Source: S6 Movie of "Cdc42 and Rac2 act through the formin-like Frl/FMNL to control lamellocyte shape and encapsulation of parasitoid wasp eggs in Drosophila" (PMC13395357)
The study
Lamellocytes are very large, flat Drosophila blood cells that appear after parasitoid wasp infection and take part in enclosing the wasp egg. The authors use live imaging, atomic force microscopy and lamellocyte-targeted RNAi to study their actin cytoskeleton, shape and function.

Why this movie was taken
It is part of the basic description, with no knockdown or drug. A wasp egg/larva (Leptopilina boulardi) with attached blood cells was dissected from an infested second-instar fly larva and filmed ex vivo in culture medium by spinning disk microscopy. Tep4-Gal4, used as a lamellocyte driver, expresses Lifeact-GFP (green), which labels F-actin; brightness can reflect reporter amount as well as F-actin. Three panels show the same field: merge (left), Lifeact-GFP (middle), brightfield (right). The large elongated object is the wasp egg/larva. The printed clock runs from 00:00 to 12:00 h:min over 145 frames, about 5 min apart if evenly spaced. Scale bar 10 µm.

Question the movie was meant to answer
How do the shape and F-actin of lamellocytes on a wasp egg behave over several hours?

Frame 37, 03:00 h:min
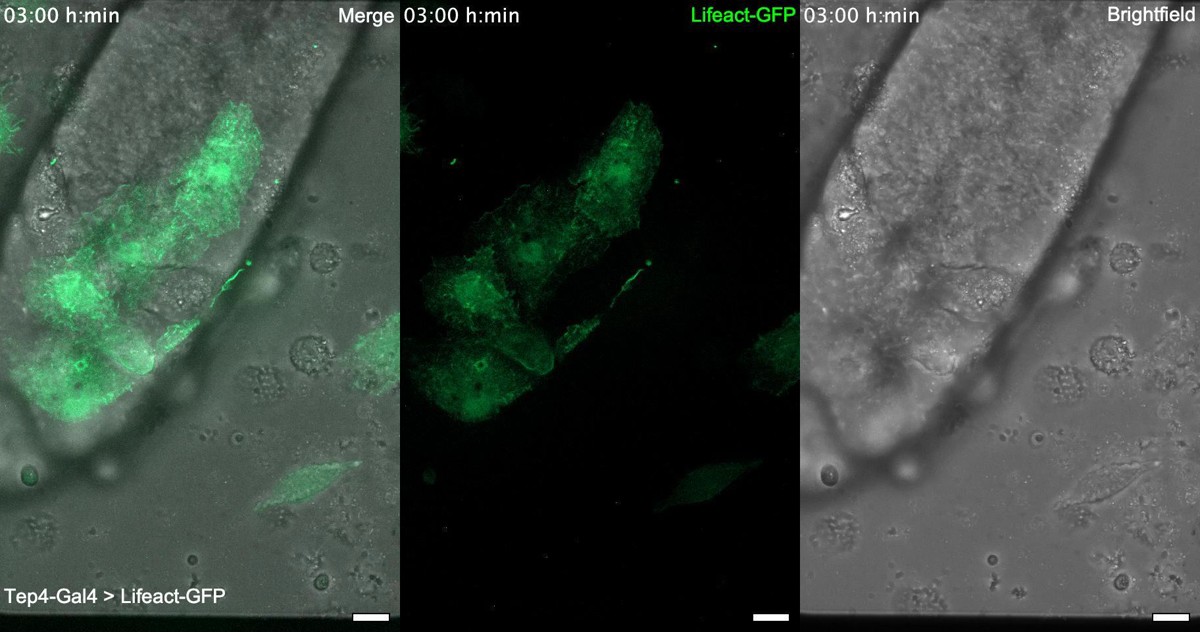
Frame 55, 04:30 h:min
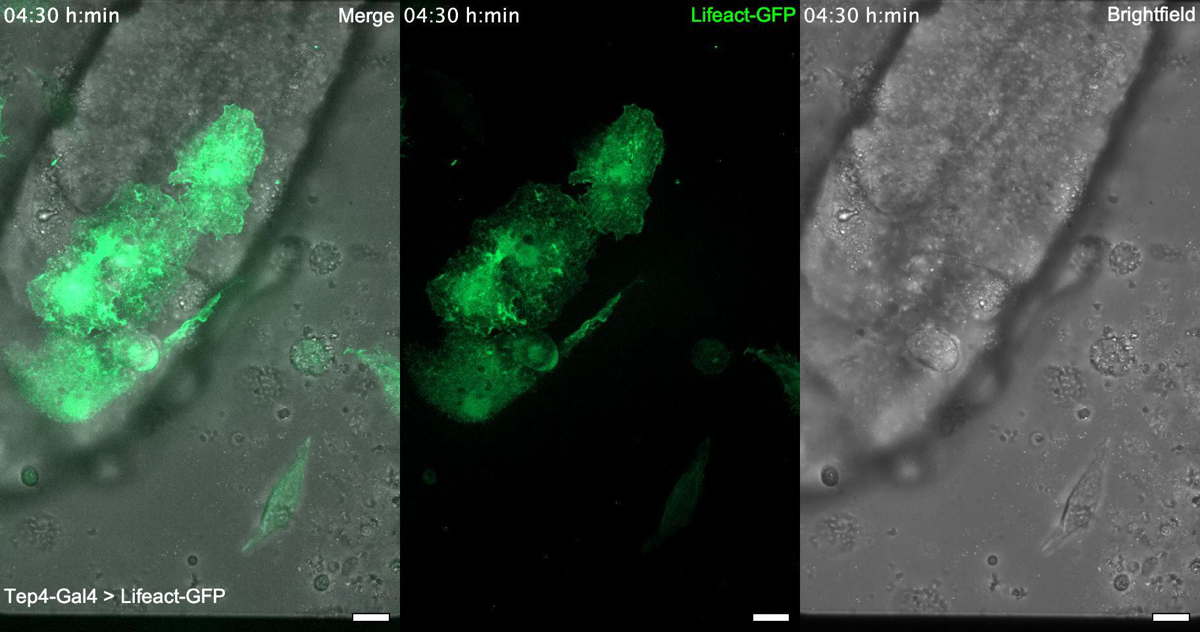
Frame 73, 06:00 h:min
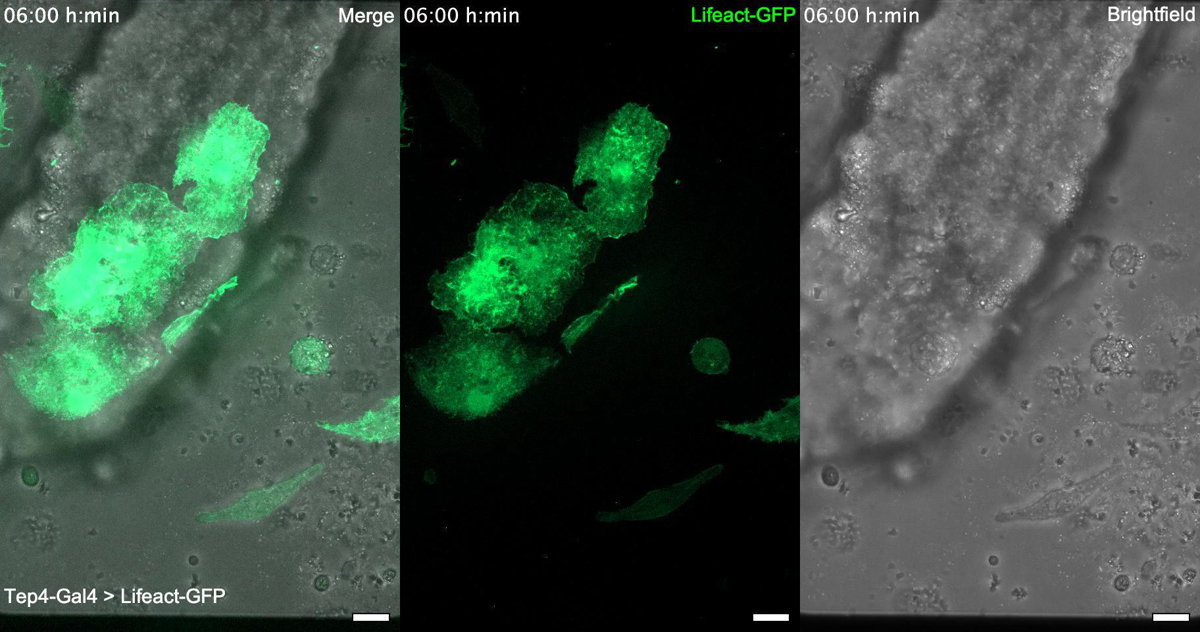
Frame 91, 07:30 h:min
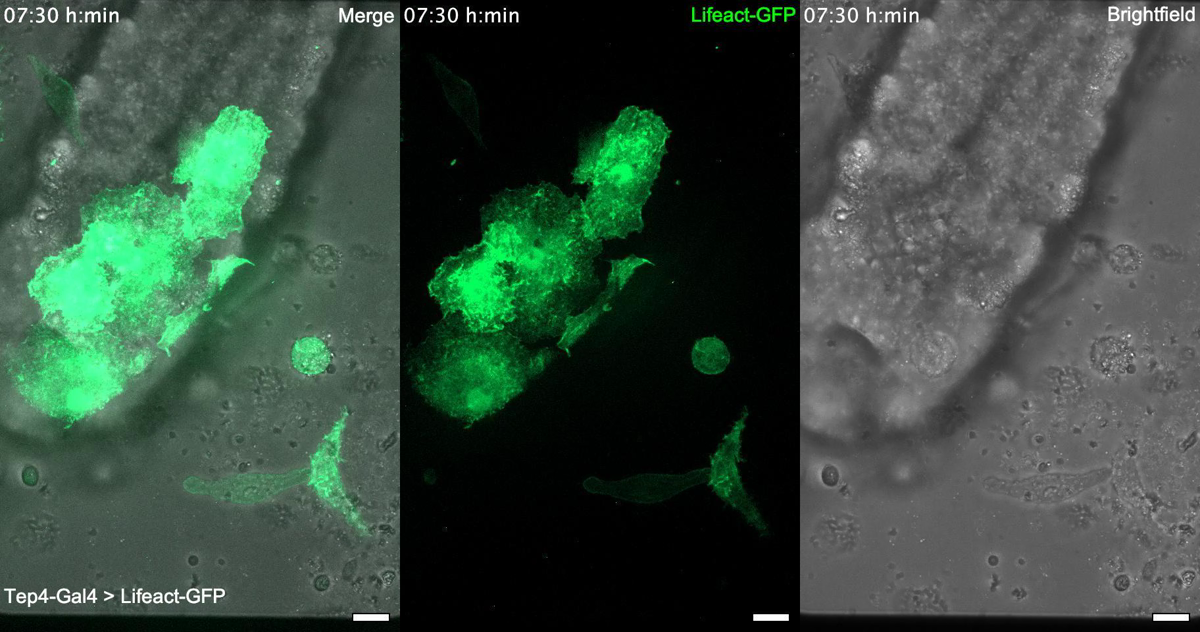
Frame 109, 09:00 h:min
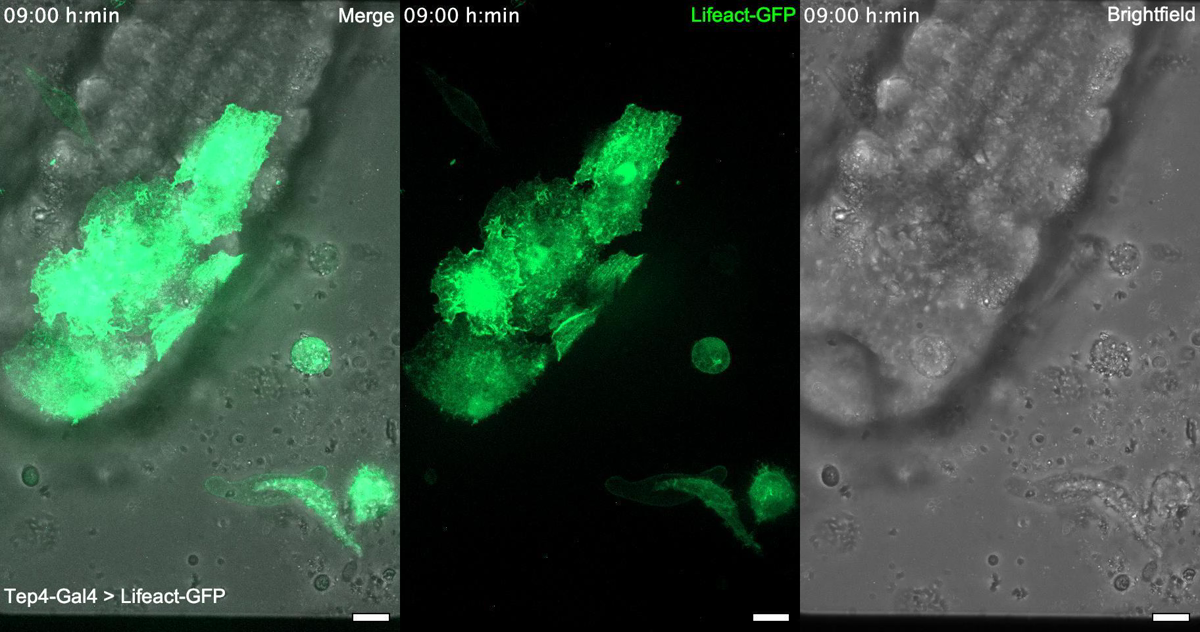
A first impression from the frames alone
A rounded hole reopens repeatedly at nearly the same spot and may be a transcellular tunnel or a fixed obstacle rather than only an intercellular gap. Seen: an opening with an F-actin-rich border recurs beside the same nucleus (clear at 02:40, 04:25, 05:45-06:10, 07:50, 08:30-08:50 and again later), is often rounded, and is covered by ruffles in between. Established elsewhere: very thin endothelial cells can open actin-rimmed macroapertures through their own bodies, which reseal. Inference: an extremely flat lamellocyte may rupture its sheet and heal in a similar way, or the site may cover a bump or poorly adhesive patch. Recurrence at one place is not explained by general ruffling.

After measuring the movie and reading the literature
Gaps between two immune cells keep reopening
Where two flat fly immune cells meet on a wasp egg, an opening with a bright actin edge forms and closes about seven times in eight hours; it looks more like one cell's restless edge pulling back from its neighbour than a cell tearing a hole in itself, but only two of the seven openings clearly show this.

First, what could not be tested. The finding asks whether each opening lies between two cells or through one. That needs two membrane colours and depth; this movie has one F-actin colour. The answer below is therefore an inference.

The observation holds. On the wasp egg a very bright, ruffling lamellocyte abuts a broader, dimmer one. Beside the dimmer cell's nucleus a dark opening with a bright curved edge forms, is covered and forms again, in about seven groups between frames 31 and 123. Enclosed openings of at least 8 um2 occur in 47 of 119 frames, up to about 46 um2 at frame 105. From frame 38 there are six troughs, spaced 78 +/- 17 min, but this rhythm is not distinguishable from correlated noise. There is no splice and little late drift. A persistent vacuole nearby is a separate structure.

'Nearly the same spot' is loose: openings are spread over about 23 um of contact, are commonest beside the nucleus, and slide within a group.

The tunnel reading is not supported, though not excluded. Of seven groups, two clearly open to the cell-free exterior as the bright cell's arm detaches (frames 31-37 and 118-125), two are ambiguous, and three stay enclosed. The bright rim lies on the bright cell's side in 25 of 25 sampled frames, while the other side looks like ordinary cell body; these frames are not independent, and the bright body lies on that side anyway. Other contacts in the field also show openings. A retracting and re-extending edge explains this most simply, at about 70%.

Evidence against a plain gap is real. The openings never fall below a quarter of their surroundings, whereas gaps elsewhere nearly reach background. Either a thin part of the neighbour lies beneath, or haze fills them in. Some enclosed examples may be circular dorsal ruffles, which the authors report in these cells. A fixed patch on the egg as sole cause fits poorly with openings that move and with full cover after about frame 125.

The source prints this field in Fig 1G' and names ruffles and protrusions, but the passages read do not describe recurring openings. Reviewer files gave no text. None of four other movies, sampled by eye, shows a counterpart, but none is a fair test. The nearest opened paper is gap/lamellipodium cycling in inflamed endothelium. What remains new is only a similar-looking sequence at one lamellocyte contact; its cause is untested.

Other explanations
1. Circular dorsal ruffle or large cup on the bright cell, with no gap: about 15%, up to 30% for the three enclosed groups. For: the source describes circular ruffles in lamellocytes; non-zero floor; enclosed shapes. Against: two groups open to the exterior. 2. Transcellular tunnel or tear-and-heal in one cell: about 8%. For: rounded enclosed examples at frames 89, 104-105, 121 and 3 of 7 groups never seen to open out. Against: one-sided rim, sliding position, two groups opening out. Not excluded for any single enclosed opening. 3. Fixed bump or poorly adhesive patch on the egg as sole cause: about 4%; as a contributor, perhaps 15% and compatible with the main explanation. For: mild clustering. Against: movement of 3-10 um, full cover after about frame 125; brightfield was uninformative. The neighbour's thick perinuclear body is a simpler obstacle, untested. 4. Vacuole, focus, display or splice artefact: about 3%.

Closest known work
Nearest opened: PMC12454053 (passages), TNF-alpha-treated human endothelium: intercellular gaps alternate with junction-associated intermittent lamellipodia, 'gap/JAIL cycles'. Same: an opening at a contact followed by an actin-rich protrusion covering it, repeatedly. Differs: VE-cadherin junctions and Arp2/3 shown there, no junction marker here, and the source reports lamellocyte cortical reorganisation independent of WAVE-Arp2/3. Left as new: only that a similar-looking sequence occurs at one lamellocyte contact on a wasp egg. PMC6119192 (passages): zebrafish oscillating junction-based lamellipodia, median 6 min; much faster, no recurrent gap as the main feature. PMC5490010 (passages): toxin-triggered endothelial transcellular apertures encircled by an actomyosin cable, resealing by lamellipodia-like extensions; here the rim is one-sided and 2 of 7 groups open outward. PMC13395357 (source, opened): names ruffles, does not analyse contact openings. PMC5481797 (abstract only): circular dorsal ruffles as actin fronts. Lamellocyte searches returned no live record of recurring contact openings; PMC4945071 not opened.

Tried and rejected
Periodicity: about 15-frame peak not above AR(1) surrogates (p 0.20-0.93); episode shuffling agrees (max autocorrelation 0.18, null 95% 0.28). Travelling wave: correlations fall to r 0.22-0.41 beyond about 14 px from the reference band; not claimed. Floor-brightness test for an underlying sheet: confounded by haze, and it also counts against a plain gap. Brightfield search for a fixed bump: uninformative. First kymograph failed, redone. Clustering against chance: not tested, because events in one group are not independent. Quantified search for openings in the other movies: not run.

